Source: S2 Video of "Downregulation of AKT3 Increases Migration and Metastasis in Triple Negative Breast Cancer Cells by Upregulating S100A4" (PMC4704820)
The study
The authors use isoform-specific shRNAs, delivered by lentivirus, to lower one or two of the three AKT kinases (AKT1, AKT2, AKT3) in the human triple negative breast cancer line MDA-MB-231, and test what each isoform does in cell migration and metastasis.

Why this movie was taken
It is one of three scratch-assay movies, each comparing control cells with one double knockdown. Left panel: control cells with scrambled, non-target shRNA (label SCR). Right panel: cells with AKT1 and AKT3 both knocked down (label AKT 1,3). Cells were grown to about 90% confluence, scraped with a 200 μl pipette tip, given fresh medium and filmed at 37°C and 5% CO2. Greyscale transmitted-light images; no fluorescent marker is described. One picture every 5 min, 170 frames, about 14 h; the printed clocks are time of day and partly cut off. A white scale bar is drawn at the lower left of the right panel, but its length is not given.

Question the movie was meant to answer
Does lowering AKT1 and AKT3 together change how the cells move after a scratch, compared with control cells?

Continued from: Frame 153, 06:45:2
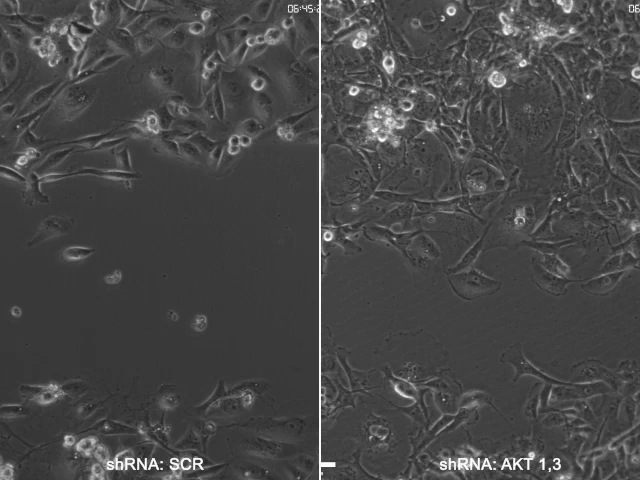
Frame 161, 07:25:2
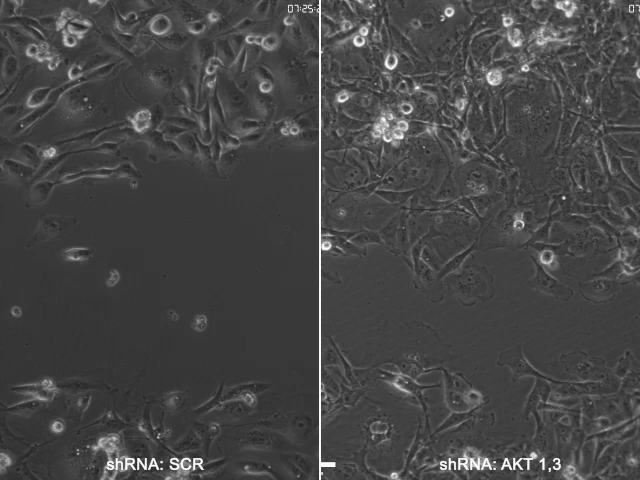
The AKT1/3-reduced leader stops translocating and spreads instead. Its fan and narrow rear give way to a flat disc ruffling nearly all round, so protrusive actin is probably no longer confined to one front, and its edge gains only slightly. The stalk behind it resolves into a separate spindle-shaped follower, confirming that possibility. Advance passes to the cells next to it, the former leader among them, which elongate and carry a slender group well into the gap. In the group beyond, a bright body rounds up within about 15 minutes while the thin lamella ahead persists; mitosis or contraction is possible. In the opposite margin, one ruffled cell spreads into a large triangle. The sphere farther back stays undivided.

In the control, the three edge spheres dim and flatten, elongated cells now occupying that site, which supports division and recovered adhesion. A large cell behind the edge rounds up. The strand bends without advancing, and gap cells barely travel. The knockdown lead grows modestly, through neighbours rather than its leader.

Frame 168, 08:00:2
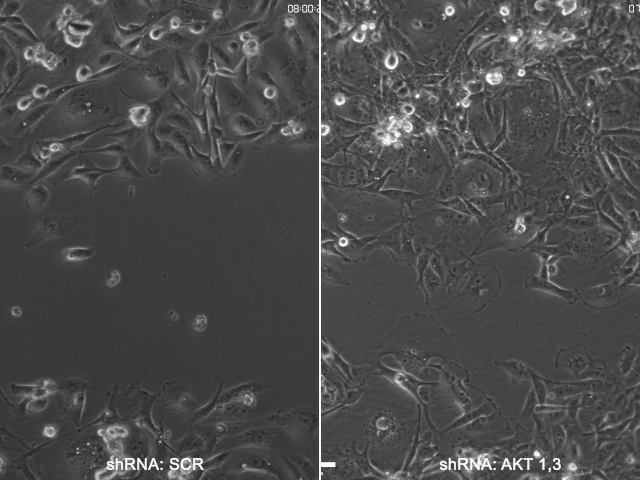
Division and modest migration advance both edges here. In the AKT1/3-reduced group beyond the leader, the rounded body breaks into about four lobes within 5 minutes, then flattens into small, compact cells still linked to the margin. That favours mitosis over contraction, with the extra lobes probably cortical blebs, though multipolar division is possible. The cell ahead of them becomes a broad bar facing the gap. The leader remains an unpolarized disc, and its thin rim creeps forward only slightly while its spindle follower crowds up behind. In the opposite margin, the pointed cell withdraws its long tips into a blunt lobe, giving up ground, and the large triangle pulls in to a jagged, narrower shape.

In the control, the large rounded cell behind the edge splits into two spheres, supporting mitosis. The strand shortens into two compact, angular cells, and the edge beside it now pushes out broad fronts, one of its clearer collective gains. The knockdown lead therefore does not widen.

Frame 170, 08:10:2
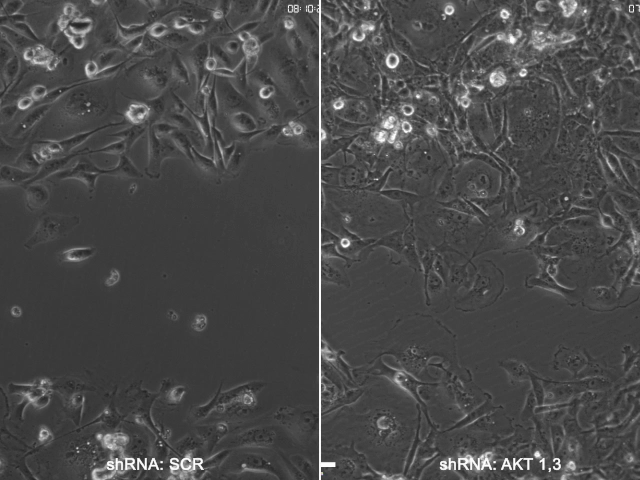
The AKT1/3-reduced population ends the movie with its opposing fronts nearly meeting at one place. The leader regains some polarity, as its ruffled disc forms a smoother, rounded lamella on its outer flank, though its body hardly moves. A very thin lamella from an opposite-margin cell reaches almost to the slender group beside it; a slight focus change makes these rims clearer, so I would not read all of this as new growth. The compact cells formed by the recent division dim and flatten, suggesting recovering adhesion.

In the control, a flat cell at the opposite margin draws up within 10 minutes into a compact, refractile body. Mitotic entry or contraction could explain this, and the movie ends before deciding. Gap cells stay put and the scratch remains wide open.

Overall, lowering AKT1 and AKT3 leaves motility intact and here accompanies clearly greater advance, built from many small gains to about two and a half times the control's. That would fit release of a brake supplied by AKT1, AKT3 or both. Unequal starting density, scraping damage and division prevent one field from proving it.

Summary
A scratch gives MDA-MB-231 edge cells free space. They normally respond with actin-driven lamellipodia, new adhesions and rear release, and AKT signalling tunes these steps. In both populations protrusion came first (by 19:55), then body movement (20:50 to 22:25). Advance after that was intermittent: both fronts nearly stalled around 00:25 as cells turned along the edge or swapped one protrusion for another. In the AKT1/3-reduced cells, leadership passed between neighbours. A second-row cell joined the front at 01:20 and a strand cell broke away to lead at 02:10. From about 05:25 the second-row cell took over, translocated by 06:45, then flattened into a disc by 07:25 while the former leader advanced in the slender group beside it. Cells divided in both populations, in the control edge from about 21:50 and its gap by 23:15, and in the knockdown clearly from 02:15, so cell number as well as motility could fill the gap. Control edge cells mostly aligned, rounded, divided and rearranged, with later gains around 08:00. By 08:10 the knockdown fronts almost touched at one place, while the control gap stayed wide.

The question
Partly answered. Yes, the AKT1/3-reduced cells closed more of the scratch. Between 18:05 and 08:10 their upper margin advanced about two and a half times as far as the control's, taking the panels to be at equal magnification. About half of that lead existed by 00:25 and it grew steadily afterwards, so interval-by-interval "modest" gains add up. Small static bodies in the control gap shift almost nowhere, and debris in the knockdown gap stays fixed through the early hours, which argues against field drift. In the companion movies, margins with AKT1 and AKT2 lowered advanced about 1.3 times as far as the control and those with AKT2 and AKT3 lowered about equally far, so the large gain appeared only where AKT2 was spared. That fits release of a brake supplied by AKT1, AKT3 or both, with AKT2 presumably sufficient for motility. The movie cannot assign the effect to AKT1 or AKT3, or prove causation: there is one field each, the same control field serves all three movies, the knockdown sheet began denser and clumped, division contributed, and the opposite margins started largely out of view.

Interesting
1. Very large, flat cells sit behind the edge, more obviously in the knockdown (04:00, 08:10), with one prominent in the control. They could be polyploid or senescent. The four-lobed rounding just before 08:00 and a knockdown cell that stayed round for over two hours before dividing at 02:40 hint at abnormal mitosis, but blebbing or chance is as likely. I am sure of their size and unsure of the cause. Test: DNA content, centrosome and senescence staining across replicates.

2. Loose cells in the control gap change shape for hours but scarcely travel, and an isolated knockdown disc also stays unpolarized early on. One stationary control gap cell still divided by 23:15, so at least that one was healthy enough to cycle. Sustained direction may need neighbours, perhaps through contact inhibition of locomotion. Moderately sure, though scraping damage could explain the others. Test: track unscraped cells plated at different densities.

3. Two neighbouring knockdown cells exchange the lead, and each shifts between fan, spindle or disc as contacts form and break (02:10, 04:35, 05:25, 07:25). Contact may steer local Rac activity. The shape changes and the exchange are clear; the mechanism is a guess. Test: Rac biosensor imaging, ablating neighbours, with single knockdowns and rescue.

